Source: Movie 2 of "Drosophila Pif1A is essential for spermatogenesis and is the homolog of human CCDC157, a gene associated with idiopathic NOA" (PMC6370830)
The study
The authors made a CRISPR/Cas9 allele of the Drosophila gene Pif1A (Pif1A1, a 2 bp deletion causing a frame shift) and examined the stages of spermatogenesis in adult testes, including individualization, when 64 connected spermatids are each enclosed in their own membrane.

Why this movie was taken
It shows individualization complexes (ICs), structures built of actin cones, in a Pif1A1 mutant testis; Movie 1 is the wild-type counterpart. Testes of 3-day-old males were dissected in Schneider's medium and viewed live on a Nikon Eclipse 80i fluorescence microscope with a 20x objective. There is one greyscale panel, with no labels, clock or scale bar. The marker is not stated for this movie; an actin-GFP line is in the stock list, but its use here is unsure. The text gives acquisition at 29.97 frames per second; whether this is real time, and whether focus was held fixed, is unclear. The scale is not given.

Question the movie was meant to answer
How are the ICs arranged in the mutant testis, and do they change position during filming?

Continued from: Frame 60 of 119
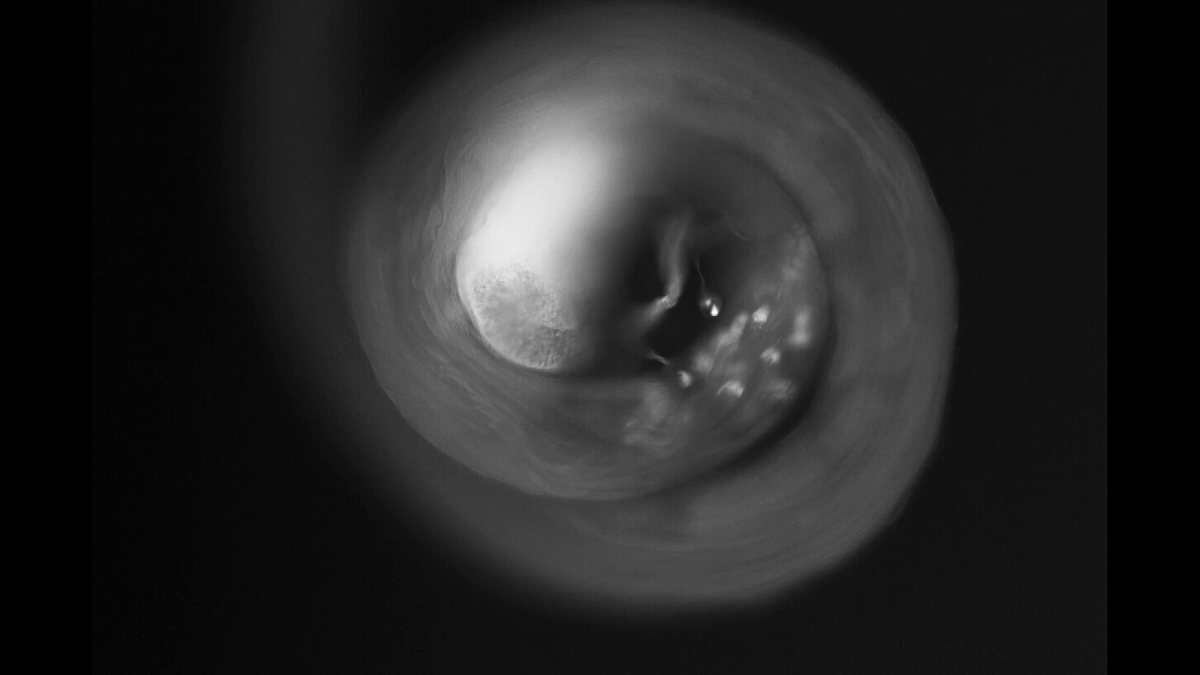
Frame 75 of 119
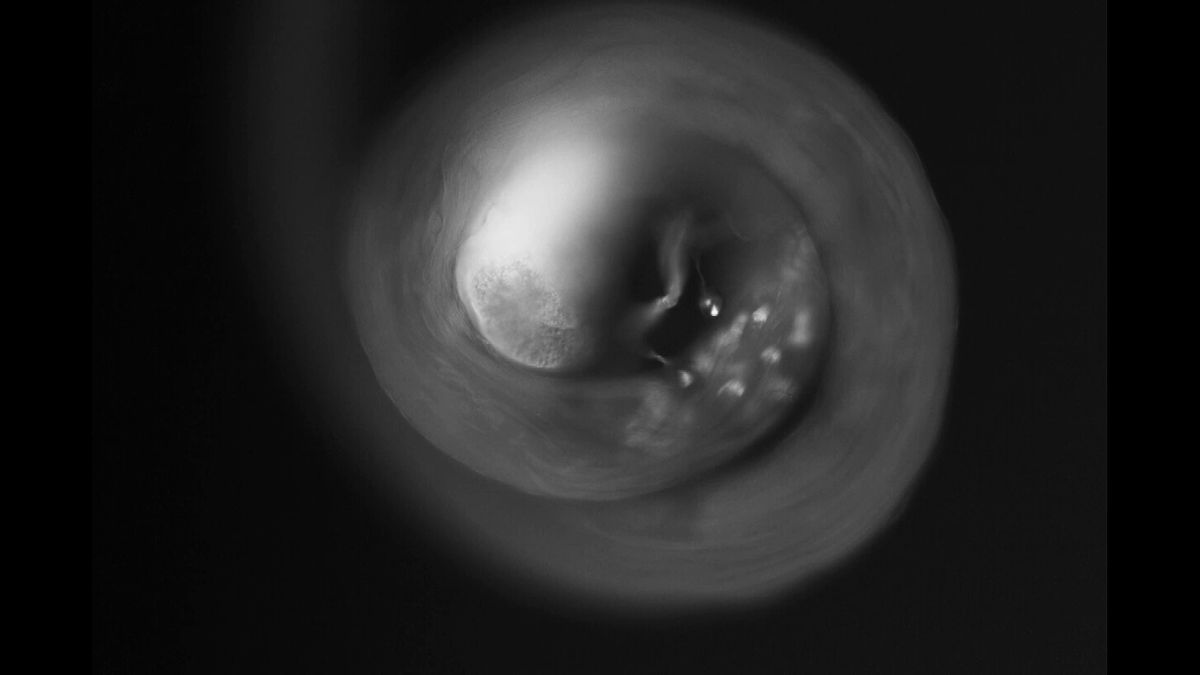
The lengthwise flow through the tube is slowing. From frame 60 to frame 75 the streaks advance about 5% of the tube's width in the outer coil and 2 to 3% beside the bright body, still in the same direction, and the tube outline does not visibly contract. A gradual slowing fits a squeeze by the sheath that is being spent, or contents that have become packed and resist further movement. The frames cannot separate these.

The candidate ICs shift by only about half a pixel. They sit at the inner end of the flow, where displacement has been smallest throughout, and they keep their shapes and spacing.

The lower edge of the bright body begins to draw back by about a pixel. If that body is seminal vesicle, its own muscle could be responsible, but a slight change of depth would look similar. None of this identifies the foci as ICs or shows that they are stalled: half a second more, if real time, is still too short for cone travel.

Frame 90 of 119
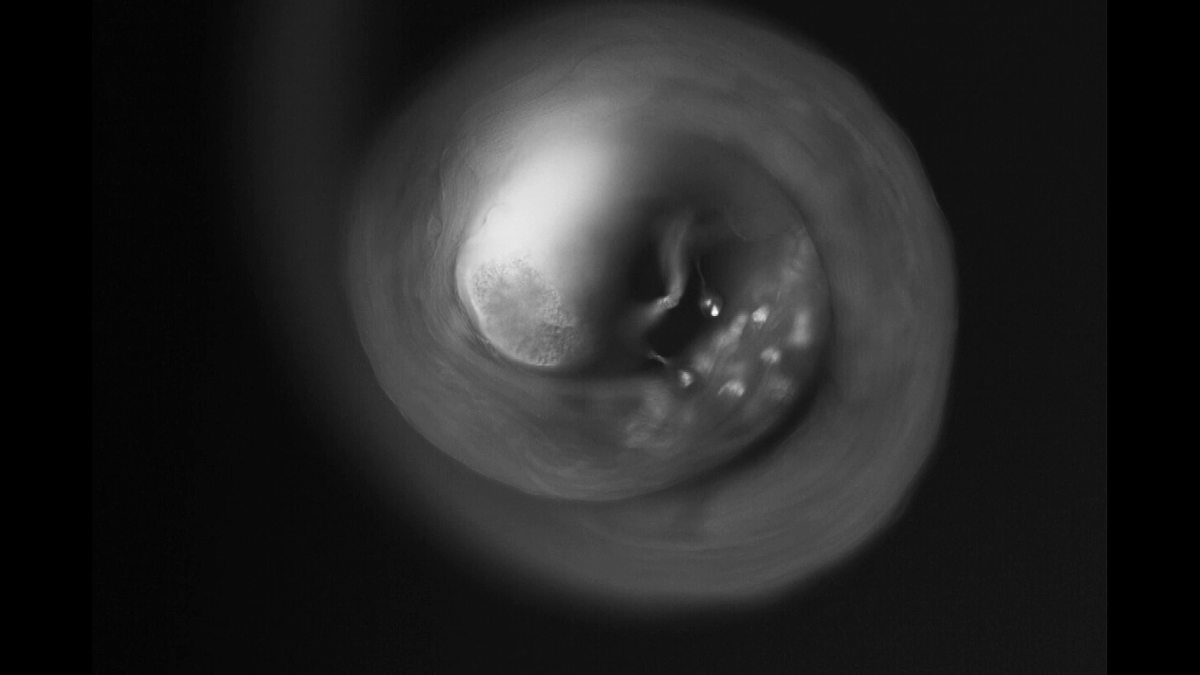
The lengthwise flow has nearly run out. Between frames 75 and 90 the streaks in the middle of both coils advance only about 2% of the tube's width, still in the original direction and without turning back. The contents have therefore been moved along and left there, at least so far, rather than rocked to and fro. Tissue along the cleft between the coils seems to slide a little further.

The candidate ICs have come to rest, with no measurable shift over the interval. Each keeps its shape and its distance from its neighbours, and the strands between the coils stay put. The foci stop when the surrounding streaks slow, which supports passive carriage.

Meanwhile the lower part of the bright body draws back by about two pixels, and its grain moves with it.

The foci remain scattered, as ICs in separate cysts could be. About three seconds have passed if filming is real time, still too short to tell whether cones advance without Pif1A.

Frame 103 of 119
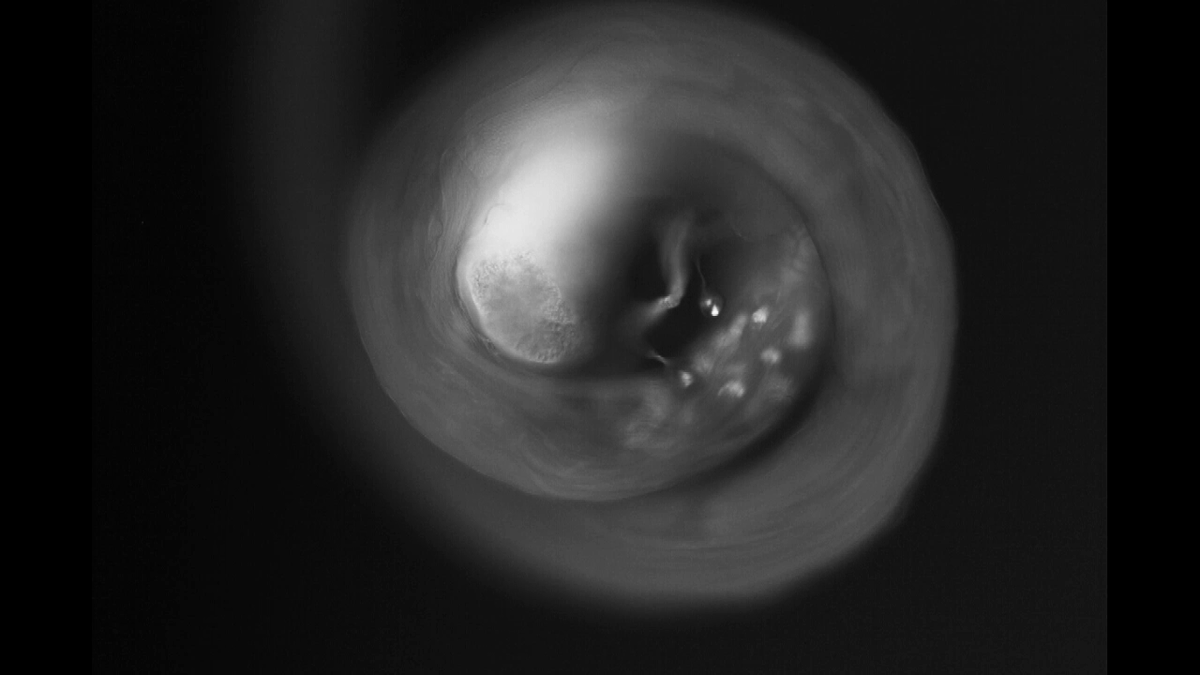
The bright body is now what moves most clearly, while the flow inside the tube has almost stopped. From frame 90 to frame 103 its lower edge draws back by about three pixels, 2% of the tube's width, and its grain shifts with the edge, so this is a displacement and not just a change in brightness. If the body is seminal vesicle, its own muscle could be shortening it, but tilt or a change of depth is also possible.

The lengthwise streaks in the middle of both coils move about a pixel or less. Along the cleft between the coils some sliding seems to persist, and a dark crease across the inner half of the outer coil is more distinct. It could be a boundary between packed cysts or a shallow constriction.

The foci hold their places to within about a pixel, and the loose scatter persists. At about 3.4 seconds, if real time, that stillness cannot reveal whether Pif1A is needed for cone advance.

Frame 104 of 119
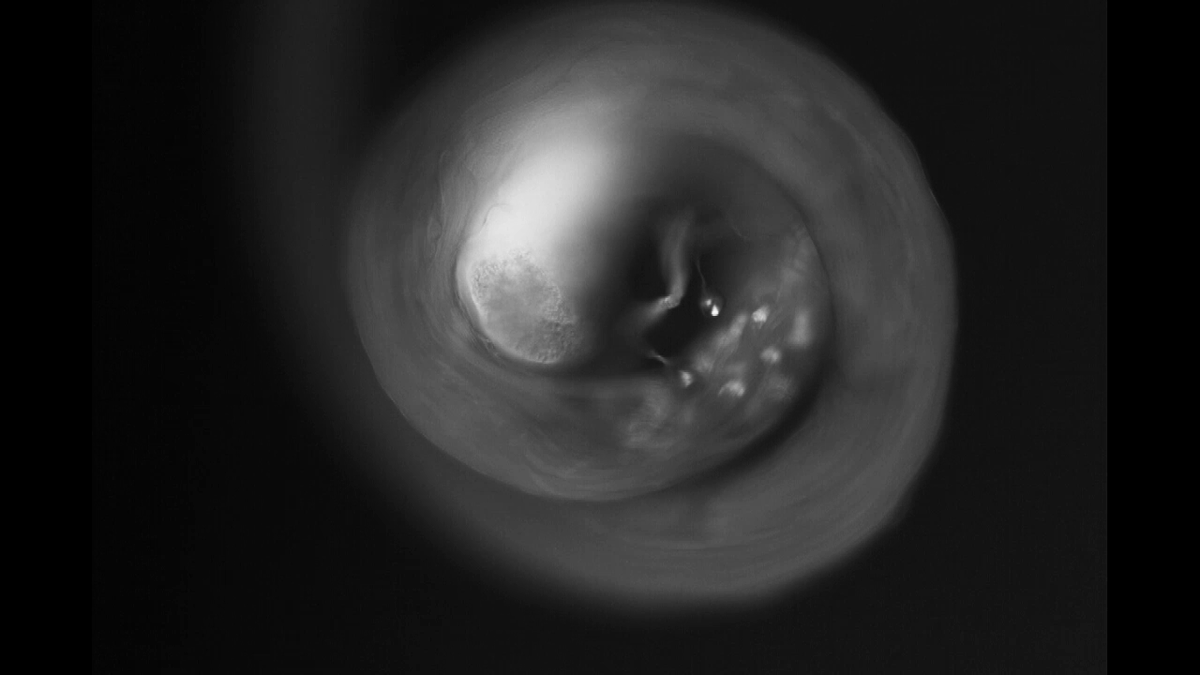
The mutant testis does not visibly move in this single frame, and its candidate ICs stay in place. Tissue dims by about 2%, no more than ordinary frame-to-frame fluctuation, and some fine texture in the tube wall above the bright body smooths slightly. This small flicker is unlike a real change of exposure and has no biological meaning.

The lower edge of the bright body keeps the drawn-back position it reached gradually. A flicker of brightness does not account for that retreat, because the body's grain travelled with its edge. The foci, stalked droplet and bridging strands also hold their positions, so the contents of the tube stay where the earlier flow left them.

The foci remain separate clumps in the same loose scatter, compatible with ICs in several cysts, but one further frame adds nothing about whether their cones can advance without Pif1A.

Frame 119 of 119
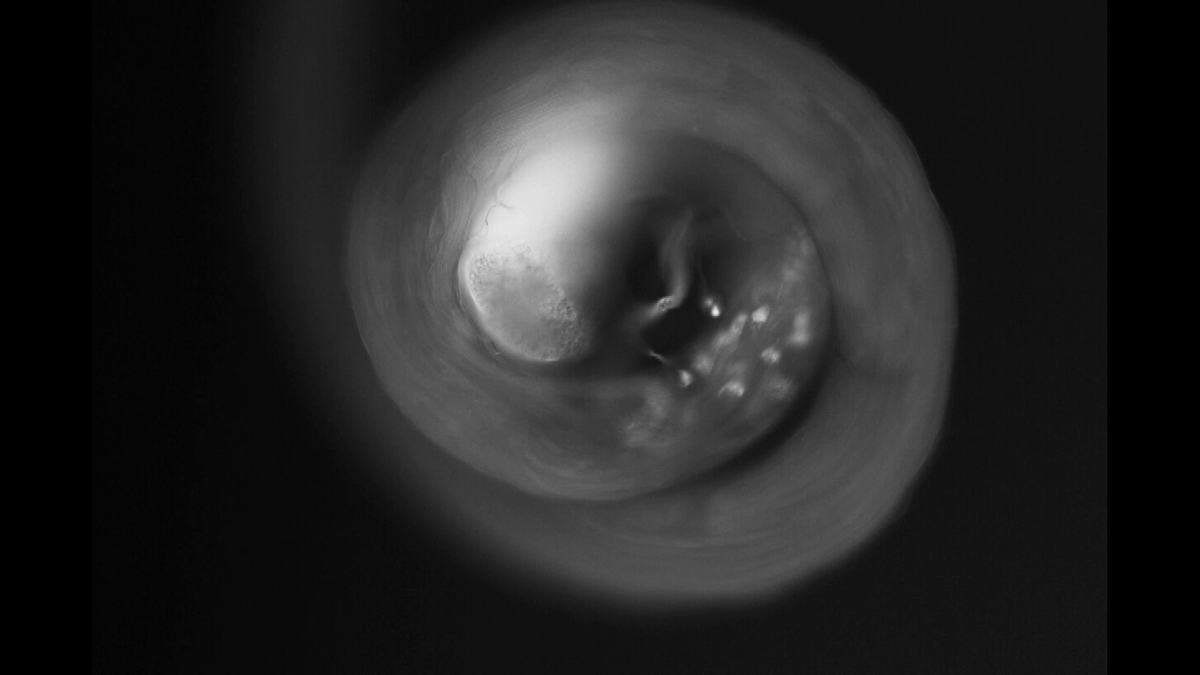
The mutant testis ends the movie with its contents almost at rest and its candidate ICs holding their places, while the surface of the bright body comes into clearer view. A fine, dark, branching line that was already faintly visible there sharpens within a couple of frames and persists. It is probably a tracheal branch, since tracheae are known to supply the testis and would stand out as unlabelled tubes. The droplet and its thread blur at the same moment without moving, so a small change in depth is the likeliest cause. The bright body's lower edge draws back by about another pixel.

From first frame to last, the tube's contents have slid along it by a quarter to a third of its width, and the foci have been carried by up to about half of their own width with their spacing nearly unchanged. If they are ICs, they lie at different positions, as separate cysts could; disorder among cones within one complex remains unresolved. Four seconds, if real time, would show no measurable cone advance even in wild type, so the movie documents an arrangement and its passive transport without testing whether cones need Pif1A to move.

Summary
In a normal testis, each cyst of 64 spermatids builds an actin cone at every nucleus. The cones travel together down the tails as an IC, wrapping each sperm in membrane and pushing out cytoplasm. In this Pif1A mutant testis, lengthwise streaks fill the coils and are probably elongated spermatid bundles. About a dozen bright foci in the inner coil are candidate ICs, though the marker is not stated.

The main event is a one-way slide of the tube's contents. Streaks in both coils move lengthwise toward the inner end by a quarter to a third of the tube's width, inside a nearly fixed outline. The slide is under way from the start and has nearly stopped by about 3 s, if filming was in real time. The foci are carried by up to about half of their own width and keep their spacing. The image is brighter from about 0.9 to 1.5 s because of exposure or gain, which does not explain the slide.

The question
The movie answers this partly. If the foci are ICs, they lie as separate clumps at different positions in the inner coil, seen best at frames 45, 90 and 119. In the wild-type movie only two compact foci stand out, side by side, so the mutant looks more crowded and scattered. That is one testis of each kind, seen from different angles, and separate cysts normally individualize at different times. Individual cones are not resolved.

The foci do change position, but with the tissue around them. The wild-type foci also drift by about one focus width, with neighbouring tissue and almost constant spacing. Normal cones would move only a fraction of a micrometre in 4 s, so neither movie tests cone advance. In another Pif1A mutant, fixed testes show cones that form beside the nuclei but do not move (PMC8950383).

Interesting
The slide probably reflects squeezing by the muscular sheath; peristalsis is known to be strong in Schneider's-type medium (PMC8689351). Confidence is high for the movement and moderate for the cause. Filming with a muscle calcium reporter, with and without a contraction blocker, would test it.

The bright body's lower edge draws back gradually, mostly after 1.5 s, by about 7% of the tube's width. If it is the seminal vesicle, its muscle could be shortening, but a depth change is also possible. Confidence in contraction is low. Fixed-focus filming with a muscle marker would help.

The foci are uneven clumps, with hazier patches among them. They could be ICs, spermatid heads, waste bags or degenerating spermatids, or a mixture. Confidence in any one identity is low. Phalloidin with DNA and cleaved-caspase staining would separate these, and Pif1A rescue would show whether the pattern depends on the gene.

